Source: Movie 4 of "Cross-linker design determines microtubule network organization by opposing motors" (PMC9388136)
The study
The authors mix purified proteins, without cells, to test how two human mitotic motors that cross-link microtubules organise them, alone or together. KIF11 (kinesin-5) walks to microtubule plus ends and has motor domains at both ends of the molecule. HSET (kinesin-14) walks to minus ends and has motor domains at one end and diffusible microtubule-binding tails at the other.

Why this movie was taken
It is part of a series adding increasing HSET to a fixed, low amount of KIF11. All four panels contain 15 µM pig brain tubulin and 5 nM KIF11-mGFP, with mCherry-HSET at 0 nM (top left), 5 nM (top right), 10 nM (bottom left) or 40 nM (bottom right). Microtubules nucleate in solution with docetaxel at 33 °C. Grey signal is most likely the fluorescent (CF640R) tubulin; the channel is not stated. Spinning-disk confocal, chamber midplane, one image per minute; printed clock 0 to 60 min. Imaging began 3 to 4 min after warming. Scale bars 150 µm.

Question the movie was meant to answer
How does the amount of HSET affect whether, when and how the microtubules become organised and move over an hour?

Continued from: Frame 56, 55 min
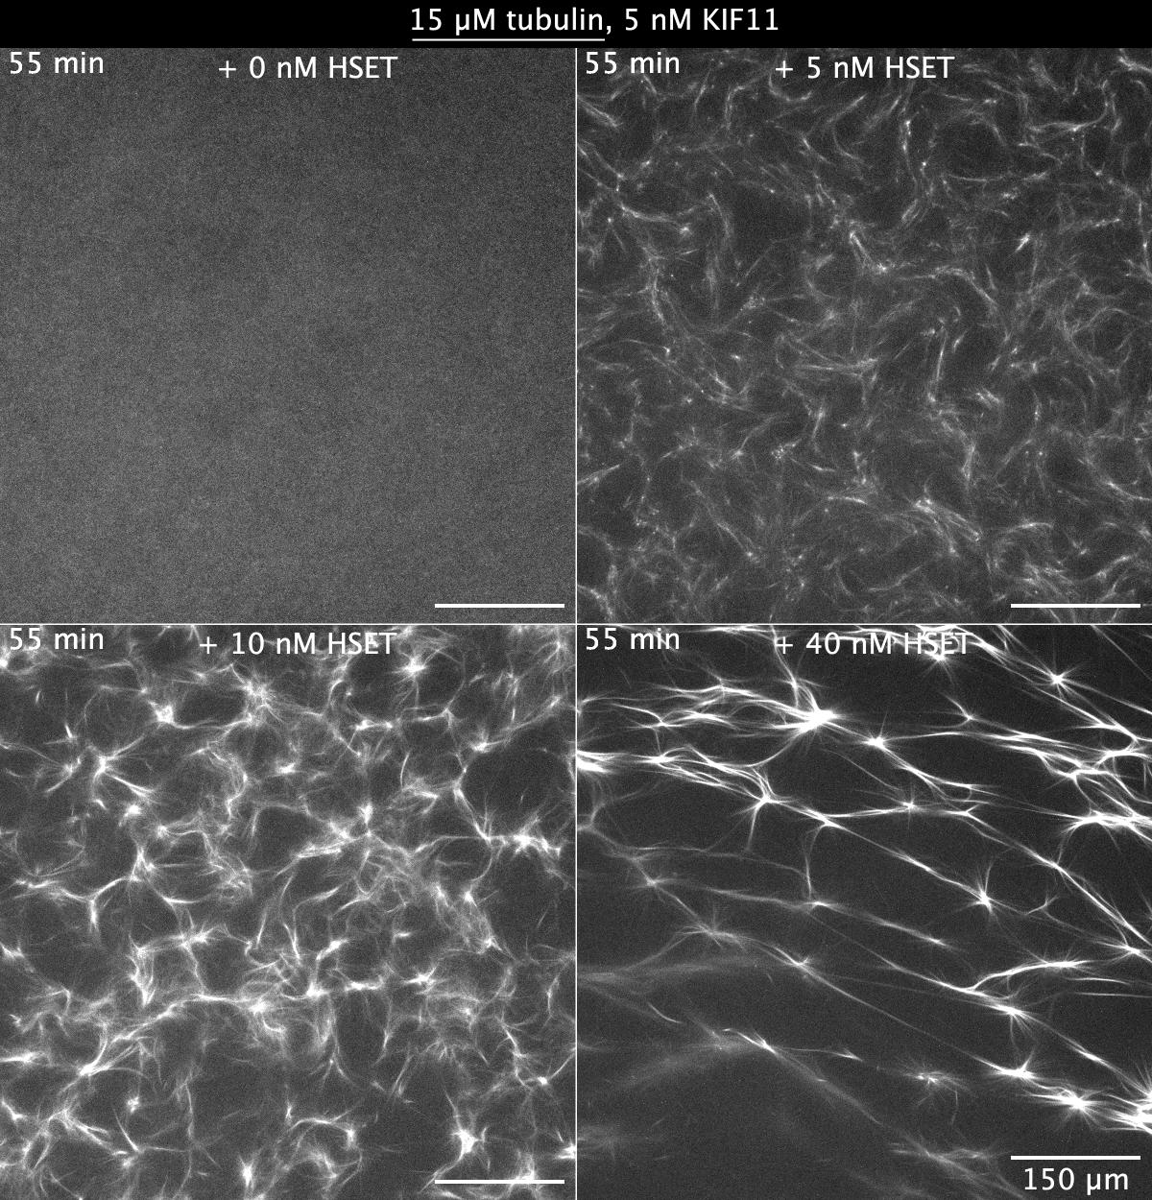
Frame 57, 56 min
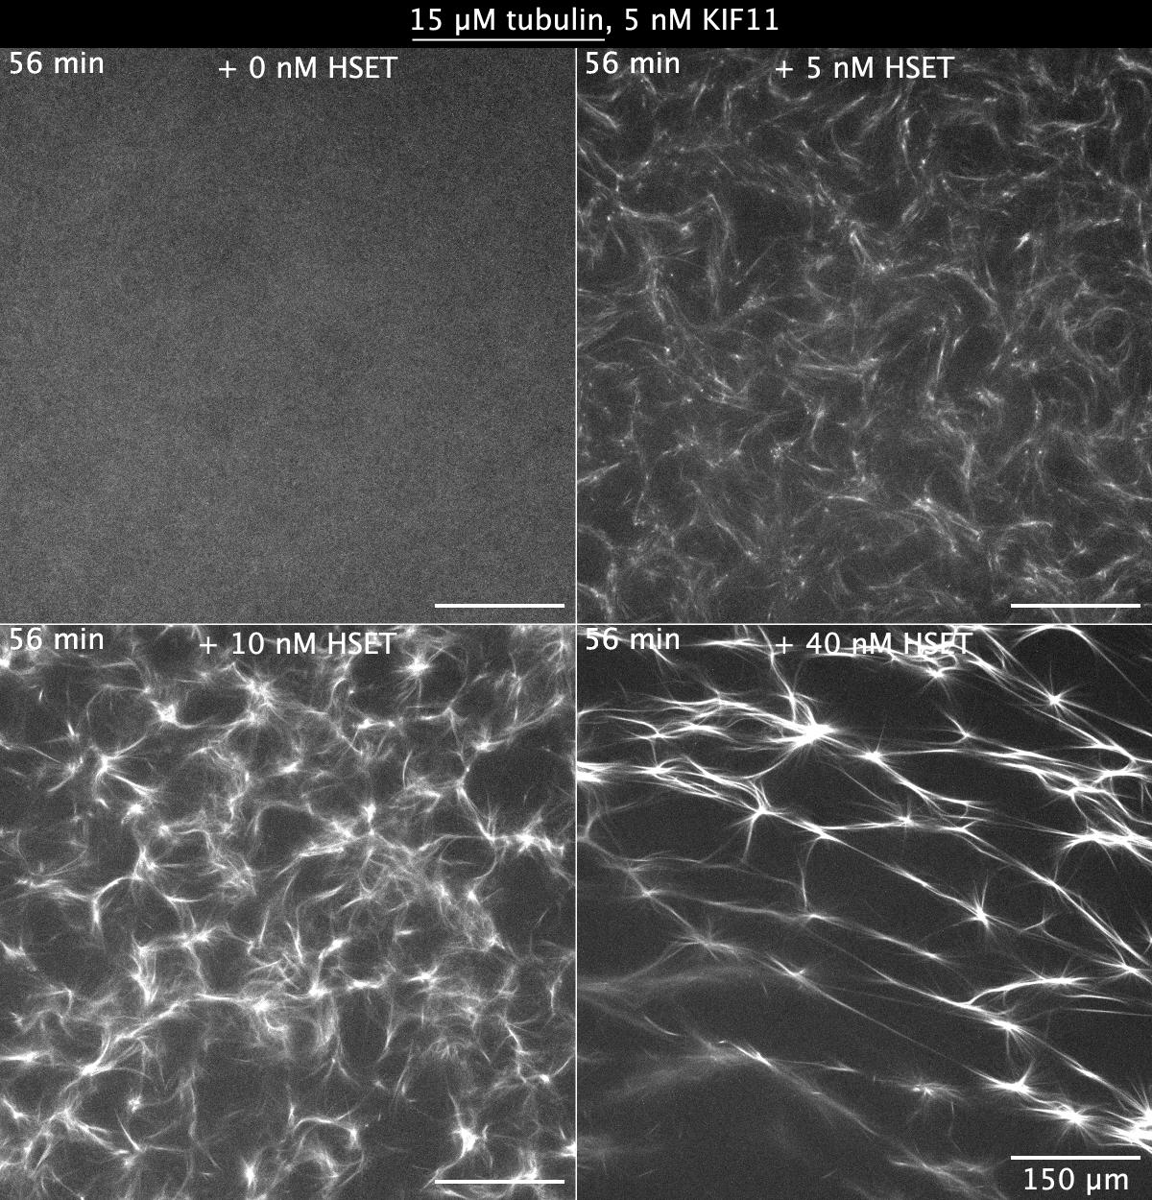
At 40 nM HSET, the microtubule network behaves as a cross-linked but yielding gel, carried and sheared while its bundles keep lengthening slowly. Junctions at the faster end of the extension axis advance about 17–24 µm in 1 min, against roughly 11–16 µm at the other end. The trailing aster at the fast end again gains on the leading aster row, and the array as a whole shortens across its bundles by about 1%, although spacing at the slow end holds. This crowding has persisted for several minutes, so it is unlikely to be measurement error, but its unevenness leaves both pulling between junctions and uneven flow possible.

The thin bundle between asters lengthens by up to about 2% and the array by about 0.7% along the bundles, and junctions pivot without detaching. Bundles therefore still slip internally, whether motors drive this or merely permit it under load. More junctions and a curved bundle enter behind the array, already organised.

At 10 nM, nodes and meshes hold almost still, as does the 5 nM mesh over this minute; KIF11 alone remains featureless. Sustained large-scale transport thus remains confined to the highest HSET dose.

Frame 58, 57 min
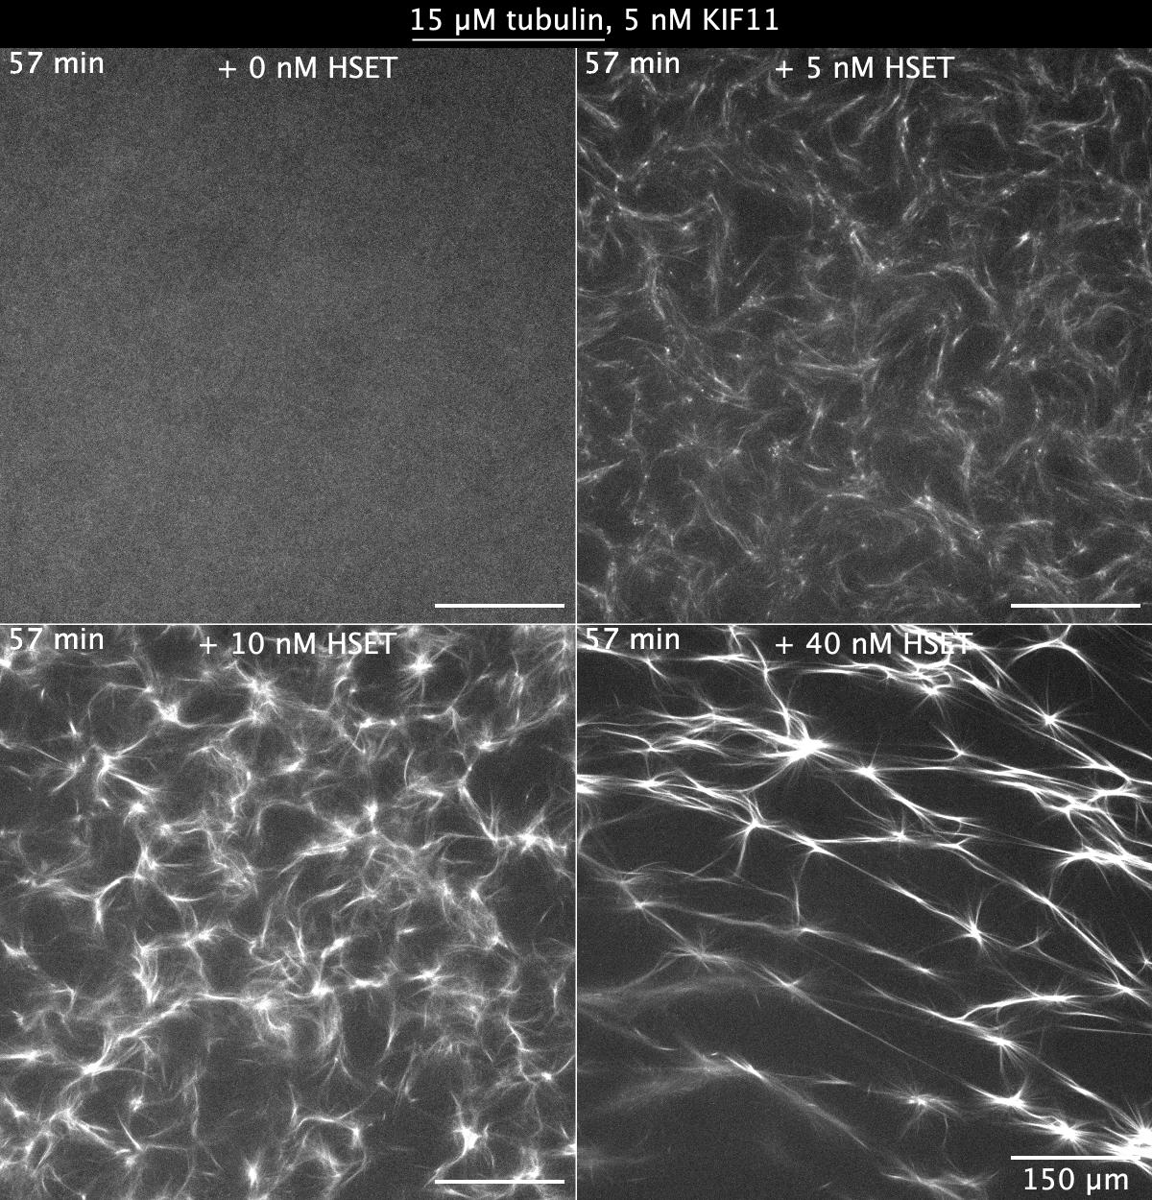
At 40 nM HSET, the cross-linked microtubule network is still carried along intact, and its two ends now move at slightly more similar speeds. Junctions at the faster end of the extension axis advance about 19–24 µm in 1 min, against roughly 17–19 µm at the other end. This shear is milder than in the last minute, mainly because the slow end has sped up, as expected if pulling or flow now reaches it more evenly.

Rows still crowd along the travel direction. The trailing aster at the fast end gains a few micrometres on the asters ahead, and the array shortens across its bundles by about 1.1%. This compression recurs over most of the field each minute, so it is a real, weak deformation, though contraction by motors cannot be told from uneven flow. Long bundles between asters lengthen by about 1–1.5%, and the array by about 0.7%, so their junctions hold while material within them still slips or slides slowly.

At 10 nM, nodes and meshes hold; the 5 nM mesh and KIF11-only sample are unchanged over this minute.

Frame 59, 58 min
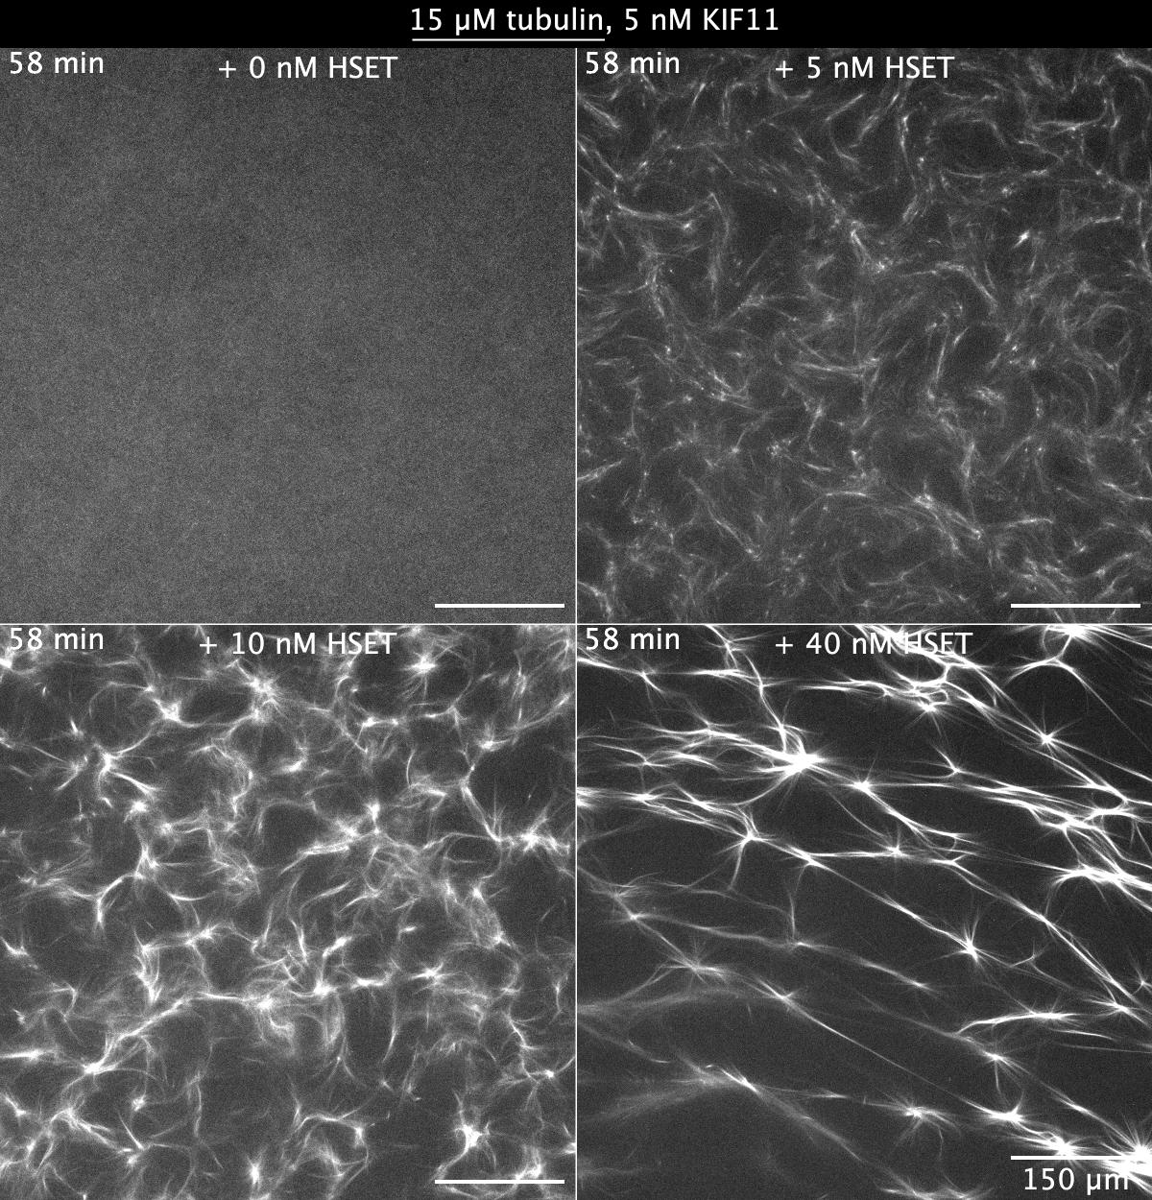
At 40 nM HSET, the cross-linked microtubule network is still carried along as one connected body, at much the same pace, with slow extension continuing. Junctions at the faster end of the extension axis advance about 19–23 µm in 1 min, against roughly 16–19 µm at the other end, so the shear stays mild. The thin bundle between asters lengthens by about 1%, close to the error of a single bundle, but the array as a whole extends by about 0.6% along its bundles and tilts by under half a degree. Slow slipping within bundles therefore goes on.

The trailing aster at the fast end gains only about 2–4 µm on junctions ahead, slow-end rows close by about 2 µm, and compression across the array eases to about 0.9%. Crowding is thus weaker but not over, which fits either a weakening pull between junctions or a more even flow.

Behind the array, a dense junction enters, linked to a forked, curved bundle already in view. Bundles therefore continue into the network outside, but pulling still cannot be separated from flow. The other three samples are unchanged over this minute.

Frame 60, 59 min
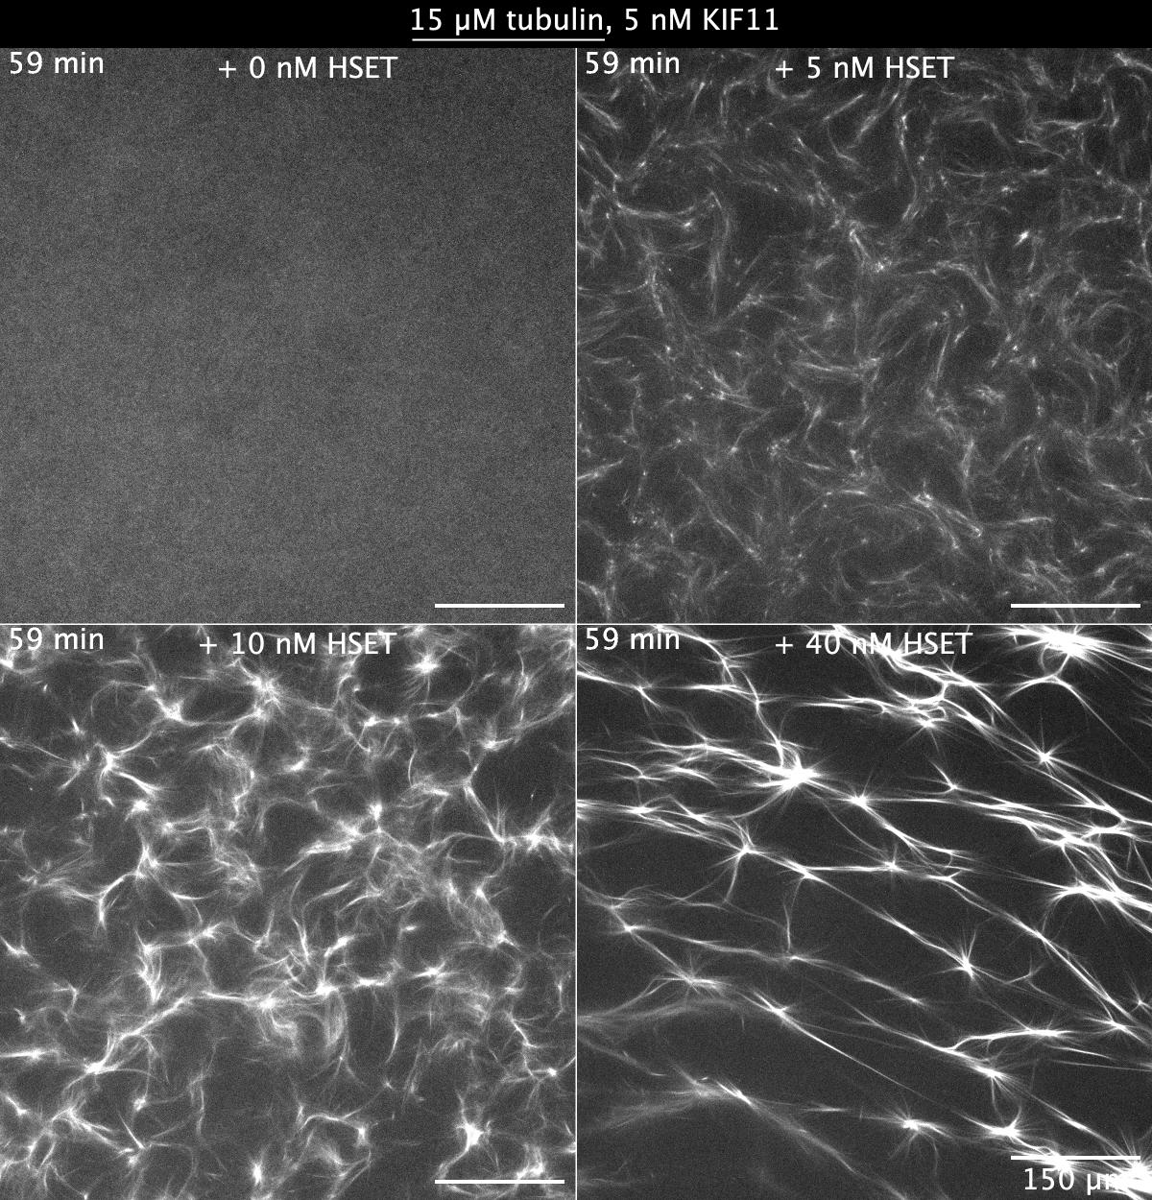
At 40 nM HSET, the cross-linked microtubule network is still carried along as one body at about the same pace, and its internal deformation is fading. Junctions at the faster end of the extension axis advance about 18–21 µm in 1 min, against roughly 13–19 µm at the other end. The thin bundle between asters tilts by about half a degree and lengthens by 1–2%, while the array extends by about 0.5% and shortens across its bundles by about 0.6%. The trailing fast-end aster no longer gains clearly on junctions ahead, so local crowding there has nearly ended. Cross-links hold throughout, with only slow slipping inside the bundles.

The dense junction that began entering last minute is now revealed as a large aster with many radiating arms, still joined to the forked bundle at unchanged spacing. So much material at one focus suggests strong end-gathering, probably of minus ends by HSET, or merger of several asters, in network that formed outside the field. The other three samples are unchanged over this minute.

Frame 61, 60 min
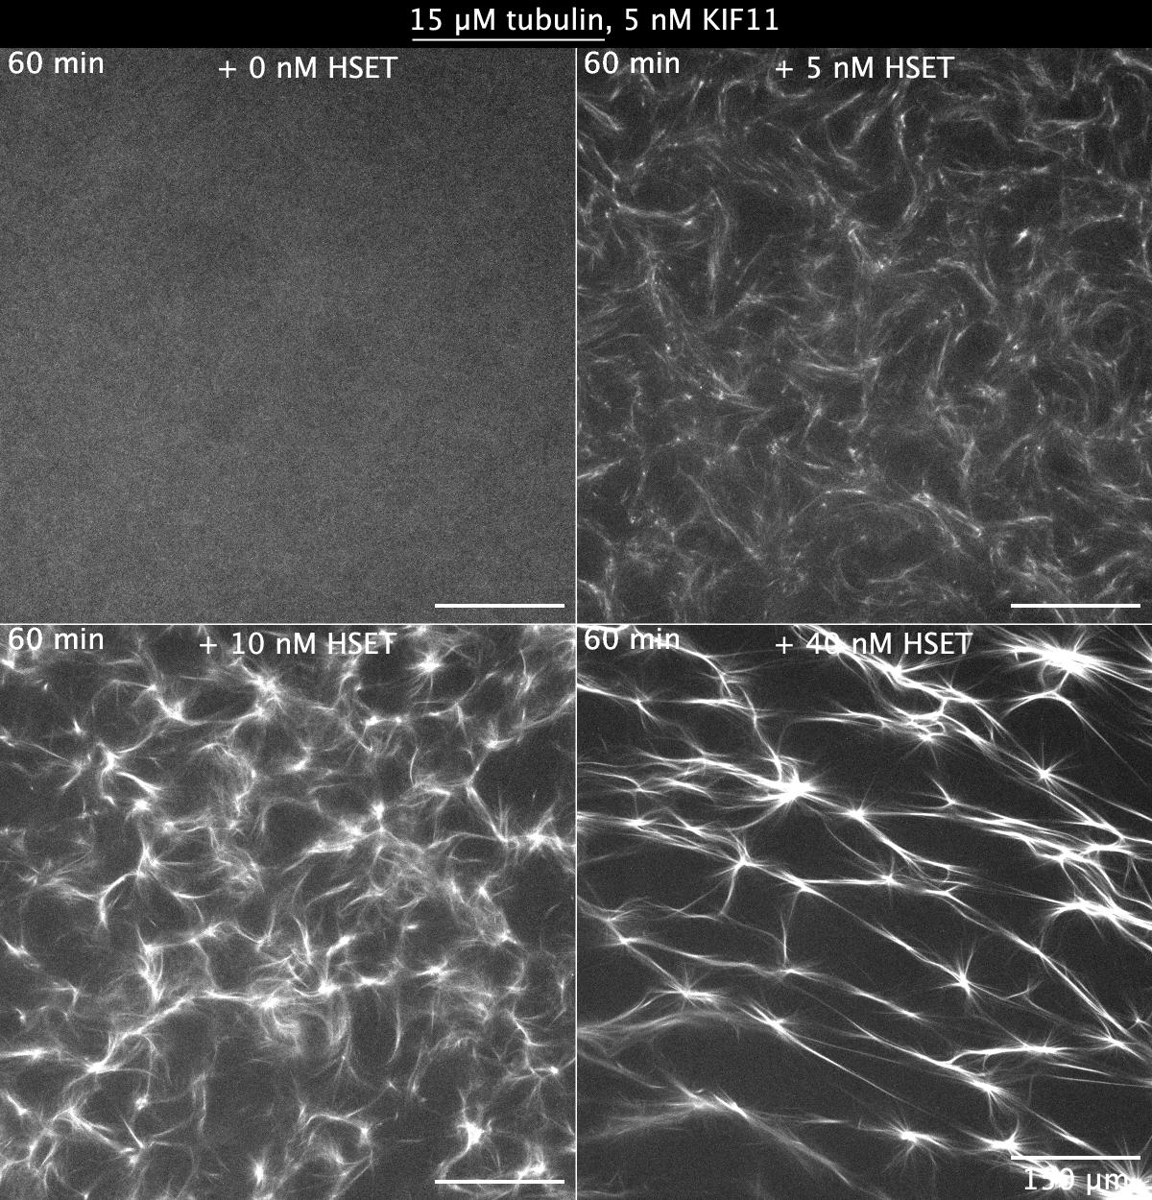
At 40 nM HSET, the microtubule network ends the hour as a connected array of asters and aligned bundles, still carried along and still extending very slowly. Junctions at the faster end of the extension axis advance about 18–21 µm in the last minute, against roughly 13–17 µm at the other end. The array lengthens by about 0.5% along its bundles and shortens across them by about 0.3%; the thin bundle between asters gains 1–2%. Small gains have added up: this bundle is about 15% longer than at 50 min. The large aster, now fully in view, keeps its spacing to the nearest aster ahead.

The motor dose therefore set the final state. Sparse KIF11 alone leaves no resolvable order, 5 nM HSET leaves long, curved bundles aligned with their neighbours but without nodes, and 10 nM leaves a connected network of aster-like nodes that keeps its shape. Only 40 nM shows sustained extension, which slows without stopping. HSET probably supplies the missing cross-links and end-gathering. Antiparallel sliding could drive extension, and fewer overlaps, balanced forces or falling ATP could slow it. KIF11's contribution, and pulling versus flow, remain unresolved.

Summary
Docetaxel-stabilised microtubules are organised by motors that cross-link and slide them. With sparse KIF11 alone, no order is resolved in 60 min. At 5 nM HSET, short bundles present at 0 min slowly become long, curved bundles aligned with their neighbours. At 10 nM, bundles appear from about 3–4 min, connect by 23 min and gather into sharper, aster-like nodes; the network drifts as one body but hardly changes shape.

At 40 nM, the field begins to stretch along one axis from about 9–10 min, before bundles have visibly joined; they form a network by about 15 min, and a void opens from about 17 min. Extension rises from about 2.6% per minute at 15 min to 3.3% at 27–31 min, then slows to about 0.5–0.8% per minute around 50 min. It continues to the end, and one thin bundle between asters lengthens by 15% over the last 10 min. Narrowing across this axis becomes strong only from about 26 min, fades around 44–46 min and returns weakly. Asters and aligned bundles meanwhile travel together at roughly 15–24 µm/min late on, keeping their junctions. HSET probably supplies cross-links and gathers minus ends; sliding, pulling from outside the field or flow could drive extension, because polarity and forces were not measured.

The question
Partly answered. HSET dose changes the kind of order as well as its amount: none resolved at 0 nM, locally aligned curved bundles at 5 nM, connected nodes at 10 nM, and extended bundles with asters at 40 nM (31 and 60 min). Sustained stretching appears only at 40 nM (15, 31 and 55 min). Timing is less simple: at 0 min, bundles are clearest at 5 nM, so first appearance does not follow dose, although connectivity comes sooner at 40 than at 10 nM. How motion arises remains open. The 40 nM sample drifted uniformly by 6–10 µm/min even before its bundles were linked, so flow or stage drift is present. One field per dose and no HSET-only control at this tubulin level mean that neither reproducibility nor KIF11's contribution can be judged; in the same study's movies at 35 µM tubulin, 10 nM HSET alone forms asters.

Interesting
1. At 40 nM, extension slows about five-fold between 31 and 50 min but never stops, while junctions stay linked. Antiparallel overlaps may have sorted, the motors may be nearer balance, or ATP may be low. The slowdown is fairly certain, its cause is not. In the same study's seed movie at 35 µM tubulin with these motor doses, tracked microtubules slide with minus ends leading, as KIF11-type sliding would give. Polarity-marked microtubules, bleached stripes and late ATP addition would test this here.

2. The 40 nM network's shared motion reaches roughly 0.3–0.4 µm/s, against about 0.03 µm/s for KIF11 sliding (PMC10987665) and 0.15 µm/s for HSET–tubulin clusters (PMC6037785). Many sliding units outside the field could add up, or solution could flow. Confidence in the speed is high, in the source low. Tracer beads, whole-chamber imaging and ATP removal or motor inhibition would separate them.

3. At 5 nM, neighbouring bundles become steadily better aligned, ending more so than at 10 nM, where nodes sharpen instead while meshes persist. A small change in HSET may thus tip the system from aligned bundles toward end-gathering. Confidence is moderate, since each dose is one field and focus may contribute. Imaging in depth, HSET and KIF11 localisation, polarity labels and an HSET-only series would show which ends and motors form nodes.

